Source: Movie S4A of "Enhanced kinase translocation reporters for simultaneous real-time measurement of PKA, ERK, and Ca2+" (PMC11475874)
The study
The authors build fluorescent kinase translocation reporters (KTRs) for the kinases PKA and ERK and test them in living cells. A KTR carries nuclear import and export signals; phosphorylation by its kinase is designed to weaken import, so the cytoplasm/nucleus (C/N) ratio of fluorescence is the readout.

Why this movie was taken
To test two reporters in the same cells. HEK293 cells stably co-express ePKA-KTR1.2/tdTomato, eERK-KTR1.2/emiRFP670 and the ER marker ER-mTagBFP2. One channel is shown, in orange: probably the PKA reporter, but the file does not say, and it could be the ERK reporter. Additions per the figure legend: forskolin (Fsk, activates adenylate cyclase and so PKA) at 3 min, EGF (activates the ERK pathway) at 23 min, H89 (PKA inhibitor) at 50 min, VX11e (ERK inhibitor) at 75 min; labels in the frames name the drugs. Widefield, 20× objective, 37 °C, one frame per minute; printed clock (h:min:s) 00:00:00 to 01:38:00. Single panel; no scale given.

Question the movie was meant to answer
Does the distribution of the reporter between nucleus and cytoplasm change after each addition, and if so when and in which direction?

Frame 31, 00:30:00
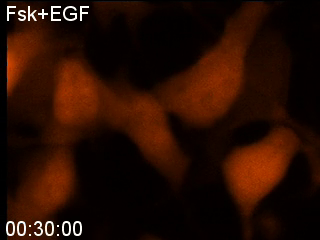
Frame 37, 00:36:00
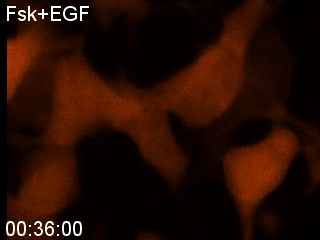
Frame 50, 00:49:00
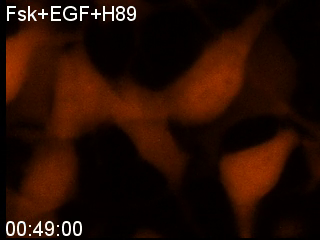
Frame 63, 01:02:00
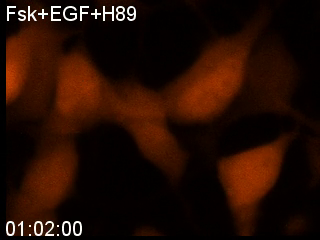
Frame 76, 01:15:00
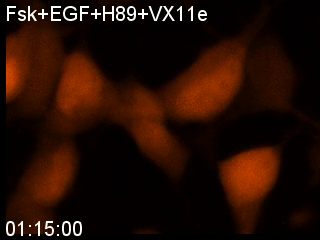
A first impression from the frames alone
The ERK-like reporter returns to nuclei around the H89 label and well before VX11e. Frames: the nuclear signal begins recovering at about frames 44 to 45, with the label H89 first present at frame 45, and most of the return is made before the VX11e label at frame 70. Established: H89 is not fully selective, while PKA inhibition might be expected to relieve rather than lower ERK signalling. Inference: adaptation to EGF, an H89 off-target effect, or delayed restraint of ERK by PKA could each explain it. This matters because the return cannot simply be credited to the ERK inhibitor.

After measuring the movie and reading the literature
ERK reporter re-enters nuclei before the ERK inhibitor
After EGF drives the ERK reporter out of the nucleus, it returns in all 3 cells whose ratio could be measured, mostly before the ERK inhibitor is added; the authors plot this decay and describe it in print, and whether the PKA inhibitor H89 or the natural fading of the EGF response drives it cannot be settled from this movie.

What cannot be tested here comes first: no movie gives forskolin plus EGF with vehicle in place of H89 in this cell line, and there is no phospho-ERK stain at these times. The cause of the return is therefore inferred.

The movie shows the ERK reporter. Supplement 4 is the same field with the PKA reporter: forskolin empties nuclei there, and does nothing visible in the main movie, where EGF does.

The observation is right. In 3 of 3 cells with a usable cytoplasm, the cytoplasm/nucleus ratio reaches 0.71-1.06, then falls; 73-91% of the eventual return is made before the VX11e label, and the slope slackens afterwards in 3 of 3. The brightest cell also regains nuclear reporter, but its shape change spoils its ratio.

Onset counts against simple fading. The ratio falls before H89 in 0 of 3 cells and after it in 3 of 3. Nuclear signal reaches its minimum before the label in 5 of 5 nuclei, but rises clearly by then in only 1 of 5, which may be a shape effect. The breakpoint, 40.5-43.1 min, cannot be separated from H89 addition at about 44 min.

Other evidence favours fading. Fig 3G holds the reader's control, in another cell line: forskolin then EGF without H89 peaks at about 38 min and declines to 59 min; EGF alone declines 0.7-fold. Fig 4B's mean peaks at 38 min, then seems to steepen at about 44. By eye, excess over baseline falls about 38% with H89 and about 28% without over 38-59 min, across cell lines. In neurons, ERK raised by PMA falls after H89 but stays nearly level with PMA alone (Fig 5D,F). Against an H89 effect, H89 slightly raises the ERK reporter after forskolin alone or after VX11e, where little ERK activity remains to lose. H89 has non-PKA targets (PMC6391403). Delayed PKA restraint is unlikely: the return continues as PKA is shut off.

I put fading as the larger part at 0.6, and an H89 acceleration being present at 0.55; these are not exclusive.

The legend's addition times (50, 75 min) disagree with the bars and labels (about 43-44, 69-70); the order is unaffected.

The finding is in the source paper. The preprint plots it and says VX11e had no effect; the journal version says H89 'possibly enhanced the time-dependent decay' of this reporter. The caution that the return cannot be credited to the ERK inhibitor is correct and already conceded. Only per-cell timing in one field is added.

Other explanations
1. H89 is the main cause, by an off-target suppression of ERK signalling, 0.3. For: the timing in 3 of 3 cells, the Fig 4B kink, Fig 5F; H89 affects AKT, RSK, AMPK and ROCK-type targets in PKA-null cells (PMC6391403). Against: the decline without H89 in Fig 3G; H89 slightly raises the ERK reporter after Fsk alone (Fig 3G) and after VX11e (Fig 4D), though neither of those cases has strong ERK activity to lose.
2. Delayed PKA restraint of ERK is the main cause, 0.04. For: PKA inhibits ERK in this paper. Against: the decline continues while the PKA reporter shows PKA being shut off (cell A 2.99 to 1.02).
3. Media addition, dilution, focus or cell retraction, 0.06. For: a step at frame 45, cell D retracts, cell C's early nuclear rise without a C/N fall. Against: smooth 25-min C/N decline in 3 of 3 cells and in the Fig 4B mean.
4. Timing labels. The legend says H89 at 50 and VX11e at 75 min, but the Fig 4B bars, movie labels and PKA-reporter drop point to about 43-44, and the bars and label to about 69-70 for VX11e. The order is unchanged, so this does not explain the return.

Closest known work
Nearest: PMC11871455 (opened, passages), the journal version of the same experiment, which makes the reader's point. Left as new: only per-cell timing in one field (3 cells). PMC11475874 (opened): plots it. PMC6391403 (opened, passages): H89 changes basophilic kinase targets in PKA-null cells; same off-target concern, no EGF/ERK reporter. PMC4023404 (opened, passages): says growth-factor ERK activation is typically transient through negative feedback, though ERK activity reporters in its PDGF-treated fibroblasts showed little adaptation; different cell, ligand and reporter. PMC6057930 (abstract opening only): static EGF gives transient ERK activation with cell variation.

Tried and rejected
Withdrawn: my earlier claim that decay had already begun before H89 in the movie. C/N shows it in 0 of 3 cells; only Fig 4B's mean shows a slight early fall. The nuclear minima before the label are stable to ROI jitter, but show the end of EGF-driven export, not return. Field-wide CV is flat at 38-46 min and rises from about 48, which also goes against early onset; it mixes in shape and bleaching. Positive control: Supplement 2 shows the VX11e response (one cell's C/N 0.93 to 0.32). Rejected: C/N of cell D (moving ROI), cell B (no clean cytoplasm), cell 2 ROIs in a check, cell b of Supplement 7 (cytoplasm ROI off the cell). Two-line nuclear breaks are unstable (38.5-49 min) and the pooled PKA break (52.5) reflects curvature; neither dates the onset. The offset between channels was corrected roughly in a check, not in a check. Four literature searches about ERK and H89 beyond the off-target search found no closer case among listed titles.

